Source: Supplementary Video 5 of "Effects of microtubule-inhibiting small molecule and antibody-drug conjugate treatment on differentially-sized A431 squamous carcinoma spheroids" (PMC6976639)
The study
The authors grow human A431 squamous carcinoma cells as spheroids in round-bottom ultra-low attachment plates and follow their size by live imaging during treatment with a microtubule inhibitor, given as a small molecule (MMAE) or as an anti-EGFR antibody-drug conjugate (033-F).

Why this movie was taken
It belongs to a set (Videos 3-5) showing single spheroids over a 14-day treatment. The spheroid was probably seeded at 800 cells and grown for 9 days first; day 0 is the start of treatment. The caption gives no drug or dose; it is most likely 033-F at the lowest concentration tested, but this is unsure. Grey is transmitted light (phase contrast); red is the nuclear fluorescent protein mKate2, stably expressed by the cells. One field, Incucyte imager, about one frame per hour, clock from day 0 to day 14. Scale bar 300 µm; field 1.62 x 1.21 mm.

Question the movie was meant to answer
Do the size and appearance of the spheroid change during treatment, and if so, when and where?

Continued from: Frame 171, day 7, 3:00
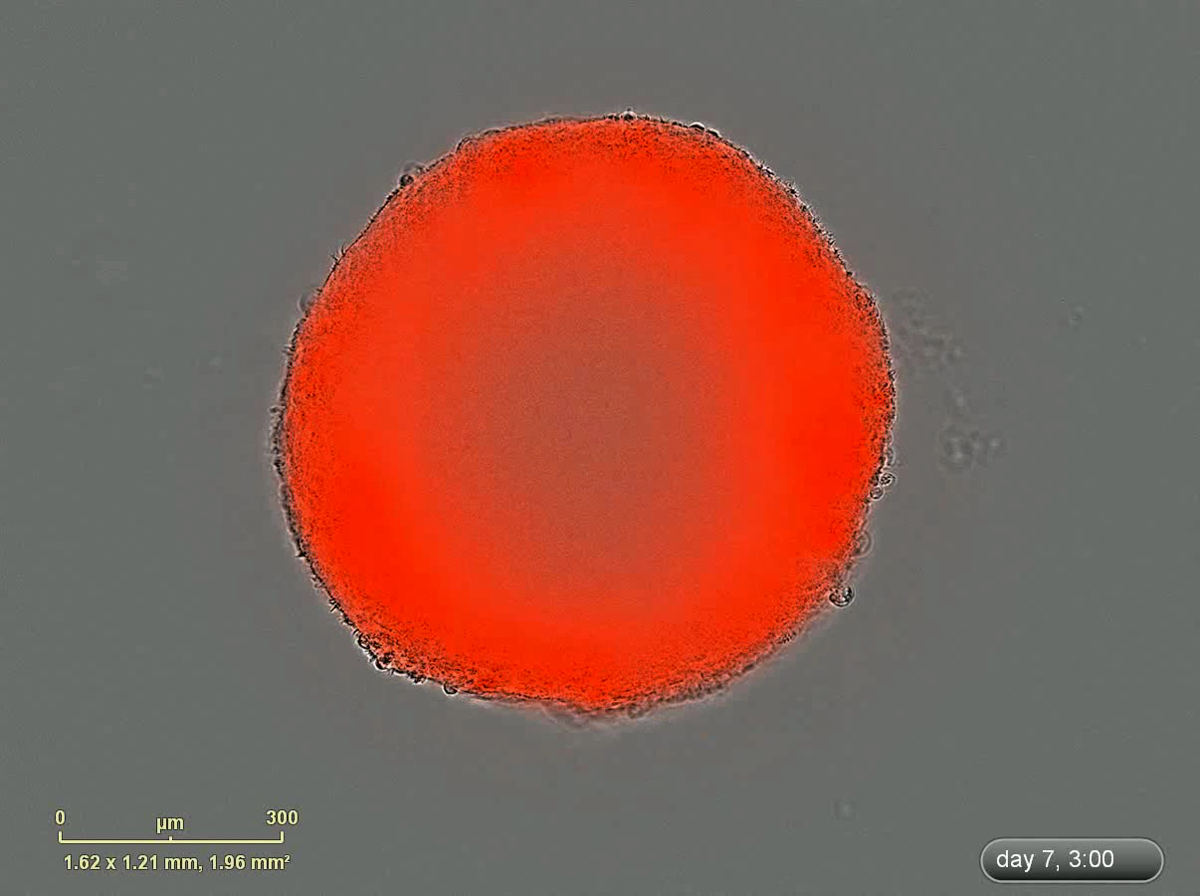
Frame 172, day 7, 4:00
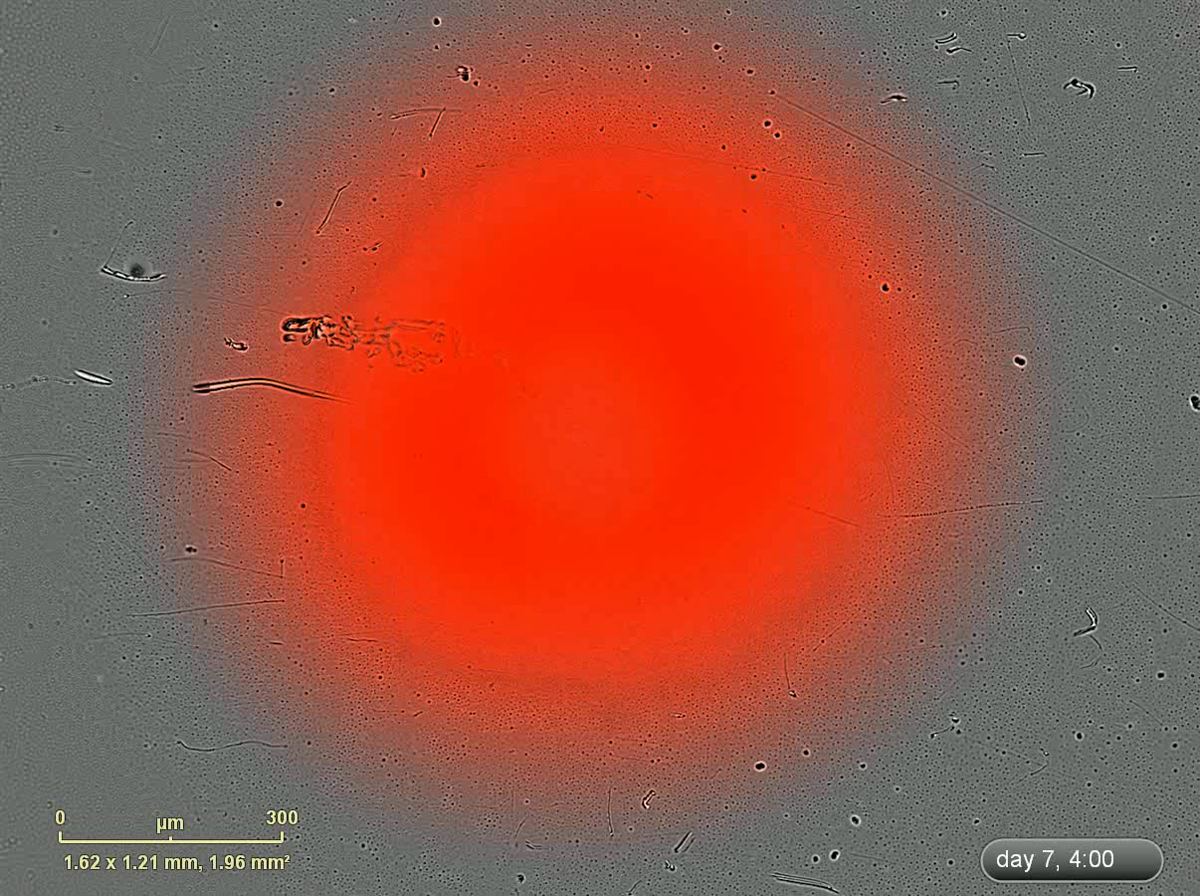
The spheroid shows no biological change that can be read in this hour. The focus has again landed on the scratched plate plastic, as at day 6, 21:00, so the broad glow is mKate2 light from the expressing shell, blurred beyond the true boundary. A cohesive mass about 815 µm across could not swell or disperse this far in an hour, and starved or dying core cells could not regain reporter that fast.

The total glow remains strong, so the shell has not abruptly lost its expressing cells. Its centre is still slightly weaker than the surrounding ring, which fits a core that remains poor in mKate2; that dip looks small and shallow only because shell light spreads over it. The specks and lines lie on the plastic and are not shed cells. Size, surface rounding and the fate of the bulging flank cells cannot be judged until focus returns, so slow net gain in the outer layers remains the best reading.

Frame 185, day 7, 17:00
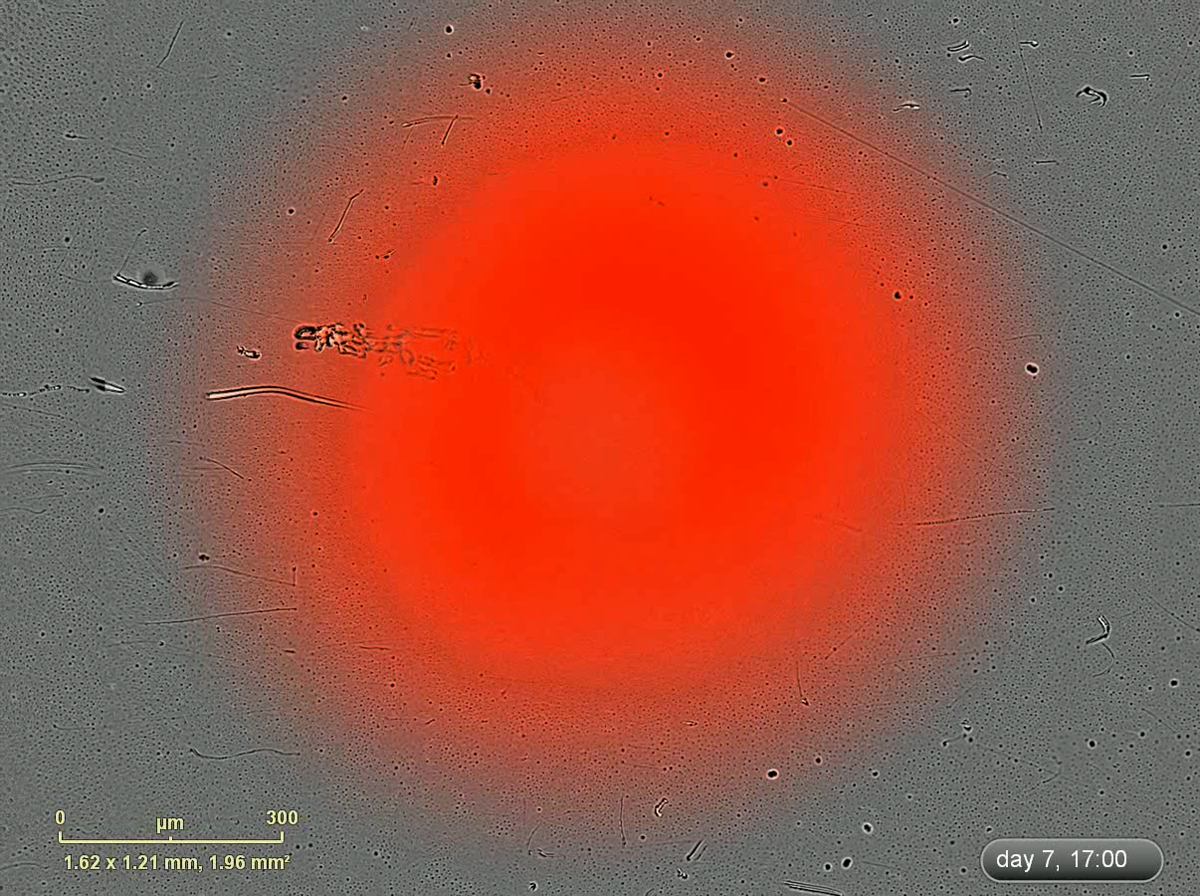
The spheroid shows no clear biological change over these 13 hours, and it still holds together as one mass of expressing cells. Focus stays on the scratched plastic throughout, so only blurred mKate2 light reports on the tissue. That glow keeps nearly the same extent, moving slightly together with the scratches as the field shifts, so neither marked swelling nor shrinkage, nor dispersal of the shell, has occurred. A gain or loss of a few percent in diameter would be hidden.

The glow also stays strong, which argues against sudden, widespread loss of expressing outer cells, although near-saturated signal would mask a modest decline. Its weaker centre persists and is perhaps slightly broader by day 7, 17:00. This agrees with a core that remains starved or dying, but the difference is too small to show that the core has expanded. Mitotic arrest, surface death and shedding cannot be judged, so this stretch cannot separate drug effect from nutrient limitation.

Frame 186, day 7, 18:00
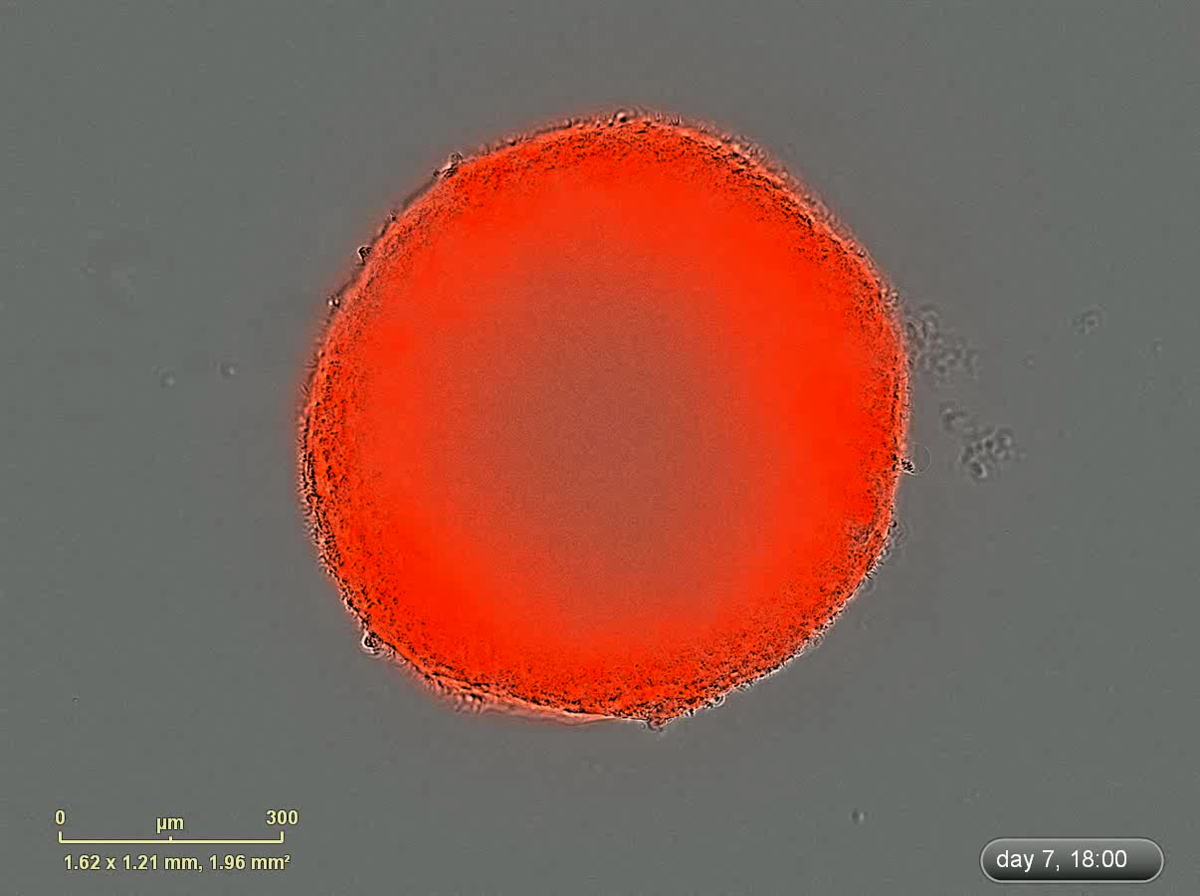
The spheroid has kept growing at its slow pace while focus was lost, so outer cells still gain slightly on loss. Back in focus, the mass is about 820-825 µm across, some 10 µm more than at day 7, 3:00, with a continuous, cohesive boundary; the larger glow an hour earlier was blurred mKate2 light. A gain of this size over 15 hours matches the earlier 0.5 µm per hour, so growth has not reached a plateau; its low rate does not say whether drug or nutrient limitation holds it down.

The mKate2-poor core is about 420 µm wide inside a strongly expressing shell about 200 µm thick, so the core has widened about as much as the spheroid has and the shell has kept its depth.

Small rounded or granular cells stud the rim. A thin-walled, clear bubble about 35 µm wide beside one granular body is probably a membrane bleb swelling from a dying cell. The clumps next to that flank lie out of focus, on the well floor, at the site of the old debris, so they do not show a new burst of shedding.

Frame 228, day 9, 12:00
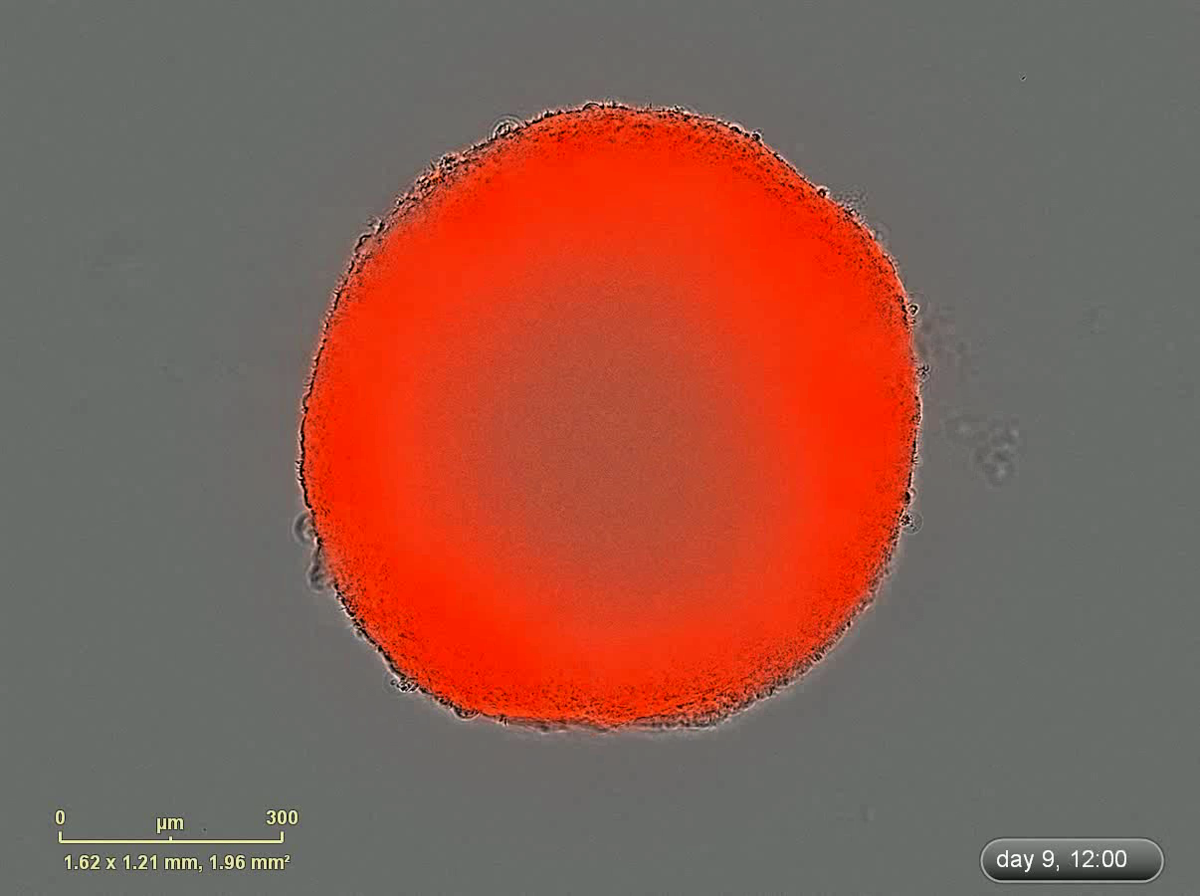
The spheroid is still gaining a little more than it loses: its mean diameter creeps from about 820 to 843 µm over 42 hours, roughly 5% more projected area. Each step is within hourly variation, but the drift continues in both width and height, at the same 0.5 µm per hour as over the past two days. Some outer cells are probably still dividing, though cell swelling or flattening of the mass could contribute.

The mKate2-poor core keeps roughly the same width, about 420-425 µm, inside a strongly expressing shell, so reporter loss is not clearly advancing.

At the rim, granular bodies with clear blebs, probably dying cells, appear on one flank from about day 8, 5:00. Similar bodies appear progressively farther along that flank until day 9, 5:00, so the spheroid may be turning slowly, or different cells may be dying in turn. By day 9, 8:00 a clear, thin-walled sphere about 50 µm wide stands there, probably a dying cell ballooning with water. Debris beside the mass does not build up, so surface death remains sparse and the boundary cohesive.

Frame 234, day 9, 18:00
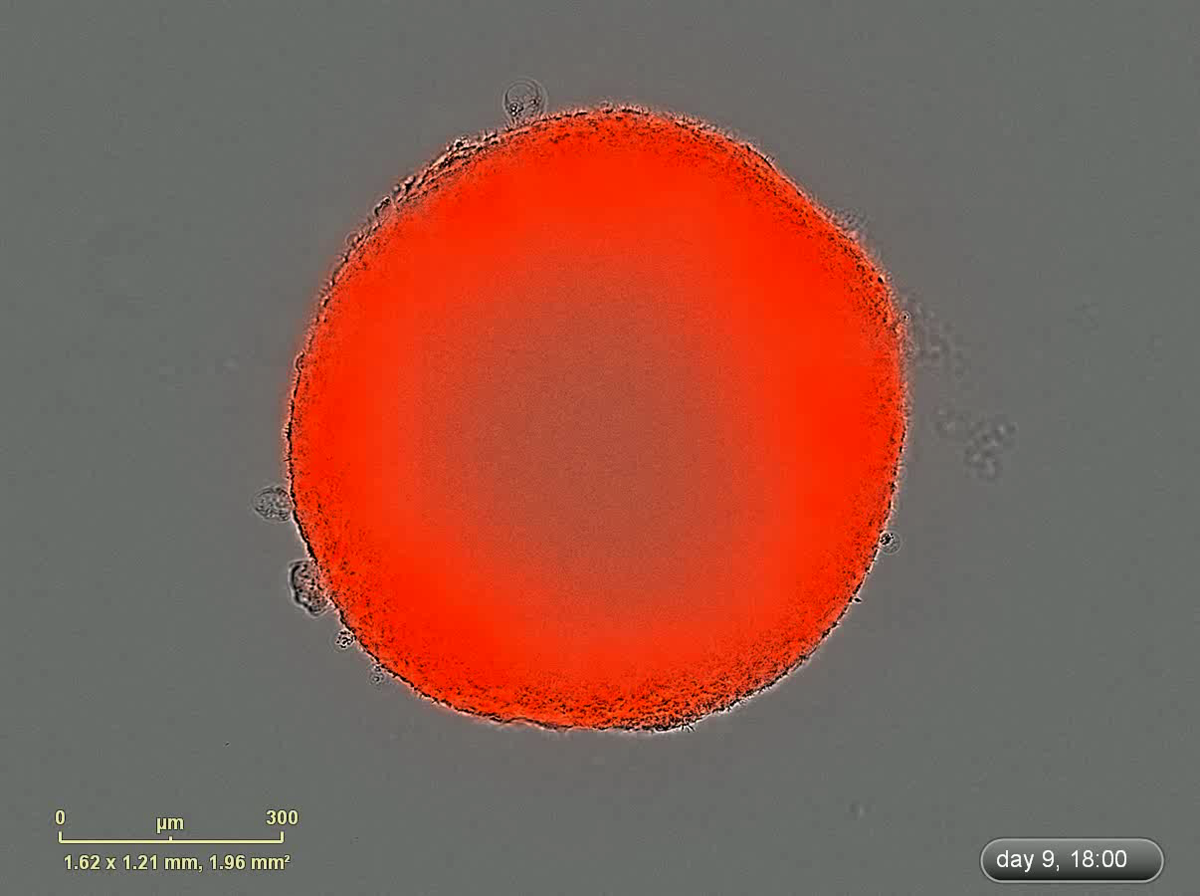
The spheroid is holding its size over these six hours, still about 840-845 µm across and cohesive, while a few surface cells swell and probably die. On the upper flank, one body bulges further from the rim between day 9, 12:00 and 14:00. It then stays attached and enlarges more slowly, becoming a thin-walled, clear sphere roughly 55 µm wide with granules inside. This is well beyond the usual size of an A431 cell, and it shows no clear mKate2 signal, so a dying cell whose membrane is ballooning as water enters fits best. Mitotic failure caused by the drug could lead there, but so could ordinary surface death: a few similar clear spheres stud the rim of a companion spheroid that is presumably untreated. A rounded mitotic cell would not look like this for hours.

Two granular bodies on the lower flank, already there out of focus at day 9, 12:00, come into view, so surface death is scattered but not clearly more frequent. The mKate2-rich shell and depleted core are unchanged, and debris does not accumulate, so these losses are still too few to shrink the mass.

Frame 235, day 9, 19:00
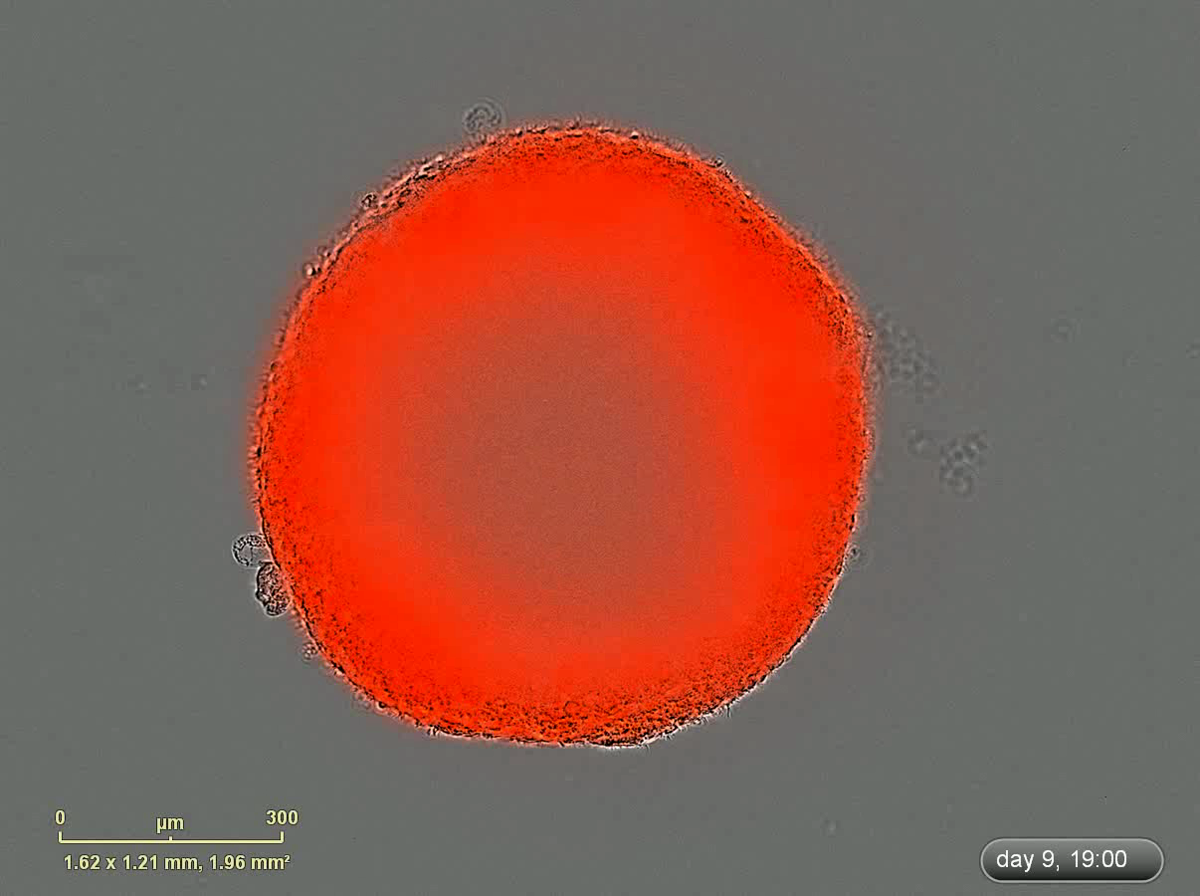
The spheroid holds its size through this hour, still about 845 µm across, so no change in outer-cell gain or loss can be read. The mass and the nearby debris shift together by nearly the same amount, so this is mostly movement of the field rather than of the tissue.

Dying surface cells are only loosely held. On the lower flank, the upper of the two granular bodies now sits 50-60 µm nearer its neighbour along the rim, almost touching it, while smaller bodies nearby keep their places. The whole spheroid has therefore not turned. The two also lay close together three hours ago before they separated, so this body probably swings on weakened adhesions rather than being carried one way, though one could have detached and another swollen. It now looks clearer and thin-walled, resembling the ballooned cell on the upper flank, which fits continued swelling. That ballooned cell stays attached and has stopped enlarging visibly, but it is now out of focus.

The mKate2-rich shell and depleted core are unchanged, so death remains a surface trickle.

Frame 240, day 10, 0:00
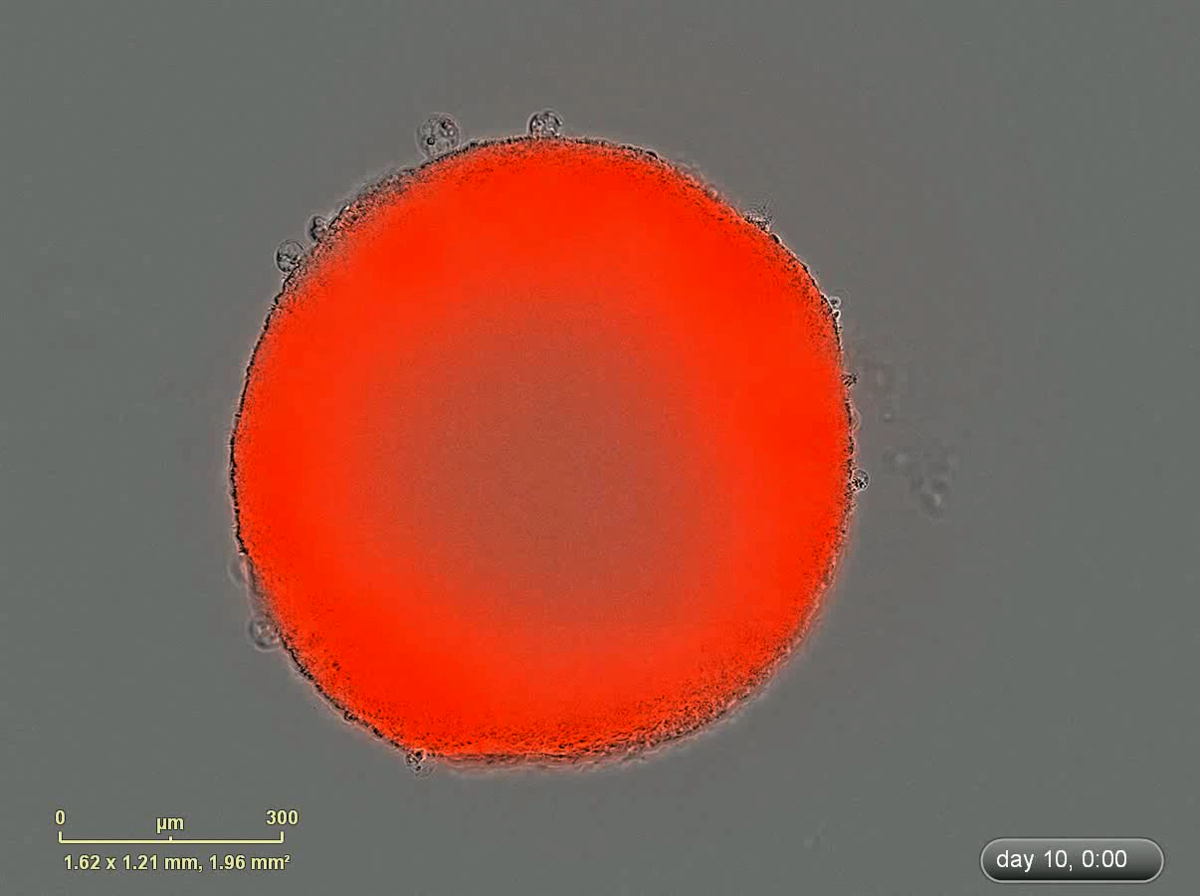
Surface cells are now ballooning at more places around the spheroid, though too few to shrink it. On the upper flank, a second small body appears beside the older ballooned cell by day 9, 21:00 and swells over three hours into a granular, clear-walled sphere about 40-45 µm wide. This repeats the earlier sequence, so a dying cell taking up water fits best. Two similar bodies become distinct on the upper shoulder by day 9, 23:00, and small ones stud the opposite flank. Changing focus reveals some of these, but not the progressive swelling, so surface death is probably becoming more frequent. Delayed mitotic failure is possible, but ordinary surface turnover is not excluded.

The older ballooned cell remains attached and has not burst, while the two lower-flank bodies are blurred, so their fate is unclear. The spheroid remains about 840 µm across and cohesive, with its mKate2-rich shell and depleted core unchanged: outer-cell gain still offsets these losses.

